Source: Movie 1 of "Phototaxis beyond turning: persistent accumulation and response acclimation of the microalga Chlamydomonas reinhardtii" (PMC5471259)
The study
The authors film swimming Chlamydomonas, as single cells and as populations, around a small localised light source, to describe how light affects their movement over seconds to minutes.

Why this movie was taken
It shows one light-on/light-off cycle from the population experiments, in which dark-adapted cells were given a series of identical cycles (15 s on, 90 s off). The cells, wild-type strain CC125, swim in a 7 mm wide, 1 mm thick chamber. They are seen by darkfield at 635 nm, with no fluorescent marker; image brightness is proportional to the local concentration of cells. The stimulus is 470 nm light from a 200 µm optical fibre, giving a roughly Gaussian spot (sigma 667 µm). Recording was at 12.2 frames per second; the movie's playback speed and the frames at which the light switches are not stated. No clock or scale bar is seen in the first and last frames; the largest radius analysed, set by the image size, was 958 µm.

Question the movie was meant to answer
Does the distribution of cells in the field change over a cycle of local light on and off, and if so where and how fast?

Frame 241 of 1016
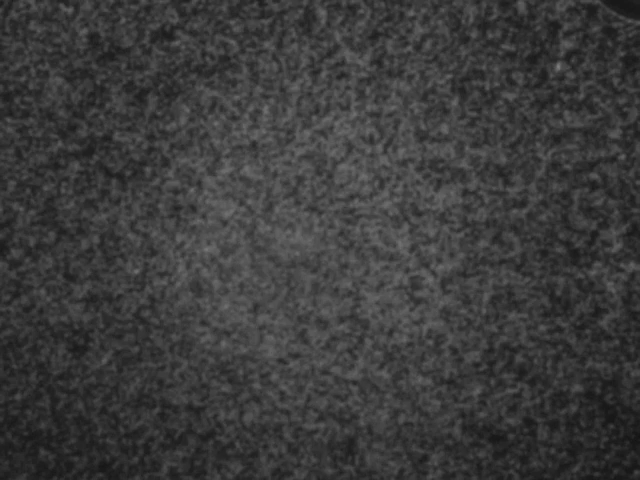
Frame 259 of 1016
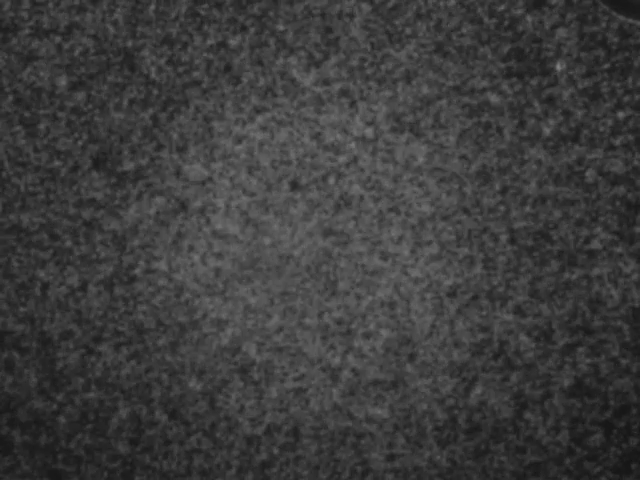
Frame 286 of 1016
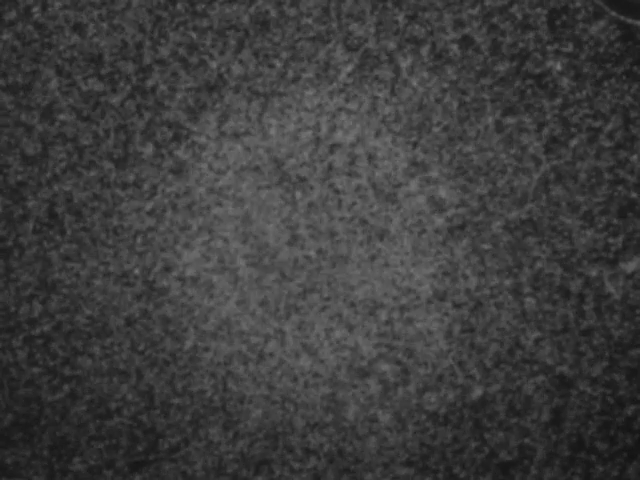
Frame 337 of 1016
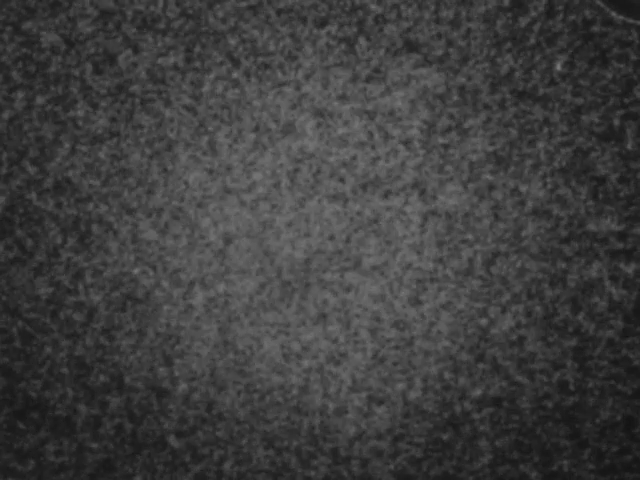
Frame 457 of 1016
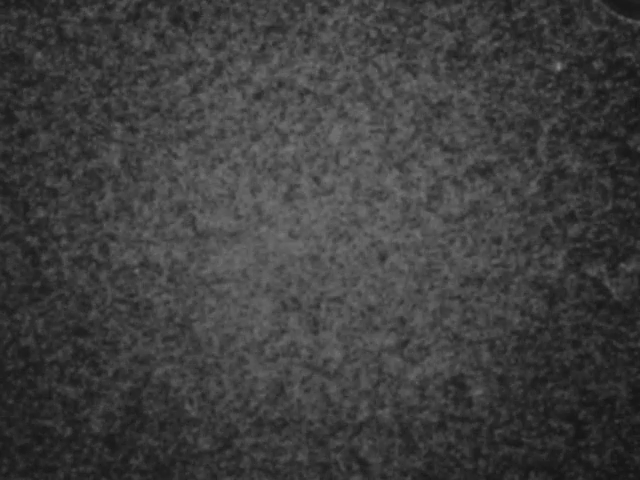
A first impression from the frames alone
Cells keep travelling inward and the crowd keeps growing for about 8 s after the probable light-off. Frames: the ring interior dims near frame 281, but the speckle's inward drift fades only slowly, reaching zero near frame 380. Scattering peaks at frames 370 to 400, and the crowd in frames 348 and 377 is fuller than in frame 286. Established: channelrhodopsin currents end within a fraction of a second, so continued steering is not expected. Inference: the candidates are long-lived headings, a slowly decaying downstream state (calcium or flagellar), or inflow driven by the dense crowd itself, since algal suspensions can form convection plumes. Each predicts something different: straight paths, continued turning toward the dark fibre, or cell-free tracers moving inward.

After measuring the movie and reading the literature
Algae keep moving inward after light goes off
In one filmed cycle, a crowd of swimming algae kept moving inward and growing for roughly six to nine seconds after its light went off; cells simply keeping their swimming direction is the likeliest but unproven reason.

The cause is not proven: no single cell can be followed here and no beads were added. What follows rests on one movie and one light-off.

Chlamydomonas cells steer toward a point light and gather round it. Do they stop gathering when it goes off? The fibre ring brightens in one step at frame 67 and darkens at 279-283, so light-off is well supported without a lamp log.

Seen. Inward drift continues, halves about 33-40 frames later, reaches zero 98-107 frames later and then turns outward, in 8 of 8 sectors. Independently, the crowd grows by a further 12-23% at 4 of 4 radii while the outer field darkens. The two measures correlate at 0.985 or more, though mass flux is only about 0.6 of speckle flux. The delay is about 7 s if light-on lasted 15 s; other time bases give about 6 to 9 s.

Already published. The paper marks this overshoot in Fig 2a, and 6 of 6 cycles in Fig S2b peak near 20 s. It blames a depletion ring. In this movie that cause looks insufficient beyond 130 px: density excess falls outward in 7 of 8 sectors, then 8 of 8, so diffusion would carry cells out at any diffusivity. Diffusing the measured profile gives an almost immediate fall. Inside 80 px the slope allows brief inward diffusion, and the paper's own model does peak about 3 s after 15 s, so the ring may contribute.

Inferred. A swimmer that stops steering does not stop swimming, so lasting headings are the simplest cause. A flux equation with memory fits 6 of 6 radii, and a simulation with this movie's measured speed and that memory reproduced the timings. But that was 1 of 16 no-memory runs; none of 8 at the paper's speed was slow enough, and published rotational diffusion suggests shorter memory. Adding about 3 s of residual steering matched the zero-crossing in 10 of 16 runs, but no run matched everything. Heading persistence is therefore favoured, about 55%, with residual steering about 25%. Flow is unlikely, because drift vanishes when the crowd is densest.

What is new is modest: measured inward drift and reversal after light-off, and evidence in one cycle against diffusion as its main cause. Tracking sparse cells and beads across light-off would decide: straight paths mean heading persistence, turning toward the dark fibre means steering memory, moving beads mean flow.

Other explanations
1) SECONDS-LONG STEERING STATE after off, added to persistence (about 25%). For: with 44 frames (about 3 s) of decaying steering, 10 of 16 simulations cross zero in the observed window and 7 of 16 match crowd peaks, against 2 and 2 of 16 without; at 78 um/s it brings zero to 5.8-8.0 s. Against: only 4 of 16 have a half-decay in the window (others mostly too slow, 49-67 frames) and 0 of 16 pass all three; flagellar photoresponse adapts in about 0.5-0.8 s (PMC7616094). A shorter memory was not simulated.

2) DEPLETION-RING REFILLING BY DIFFUSION, the paper's explanation (about 7% as main cause here). For: the profile does go below baseline beyond about 295 px; the paper's model curve peaks near 18 s, about 3 s after 15 s of light. Within about 80 px the profile rises outward (1-2 of 8 sectors negative), so brief inward diffusion is possible there. Against: at 130, 180 and 215 px the excess falls outward in 7 of 8 sectors just after off and 8 of 8 later, so diffusion is outward whatever D is, while cells drift inward. Diffusing the measured profile gives peaks 0-9 frames after off at 4 of 4 radii (observed 85-117) and excess 0.50-0.89 after 50 frames (observed 1.10-1.14), in 3 of 3 scale/rate choices.

3) CROWD-DRIVEN FLOW (about 5%). Against: drift is zero near maximum density and outward while the crowd is still dense; inward drift begins at light-on. No beads, so not excluded as a minor part.

4) LIGHT ON UNTIL ABOUT FRAME 370 or slow lamp decay (under 5%). Against: ring step at 279-283 and drift falling from then. No lamp log.

5) VERTICAL ARRIVAL into focus (about 5%, contributor). Could add brightness; cannot alone explain inward speckle drift with outer darkening.

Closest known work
NEAREST: PMC5471259 (source, opened). Same: crowd grows after light-off. Differs: cause given as depletion ring in a drift-diffusion model without heading memory. Left as new: the measured inward drift and reversal after off, and that the movie's own density slope has the wrong sign for that cause at 130 px and beyond.
PMC7616094 (opened, passages): Chlamydomonas photoresponse adaptation 0.5-0.8 s, reorientation about 1 s, rotational diffusion about 0.4 per s. No population light-off.
PMC3378596 (opened, passages): phototactic order in dense Chlamydomonas suspensions; passages read give no decay after light-off.
PMC9683786 (opened, passages): run, stop and transition states in single confined cells; slow recovery of photokinesis after step-down.
PMC7619487 (opened, passages): two-beam phototaxis; no dispersal.
Polin 2009 (source ref 35, run-and-tumble Chlamydomonas): not opened; its persistence would make heading memory unsurprising (lead only).

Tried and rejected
Light on to frame 370: rejected by ring step. Brightness drift: rejected because outer field darkens. Diffusive refilling as main cause beyond 130 px: rejected by slope sign and forward diffusion. Flow as main driver: disfavoured by timing. Slowing of cells at light-off: no speed change seen. Simulations did not decide between pure heading memory and added steering memory; a check gave no output. My first report rated heading persistence at 75%; the counts lowered it. Scale (4.06 um/px assumed, 6.2 also tried) and frame rate are inferred.

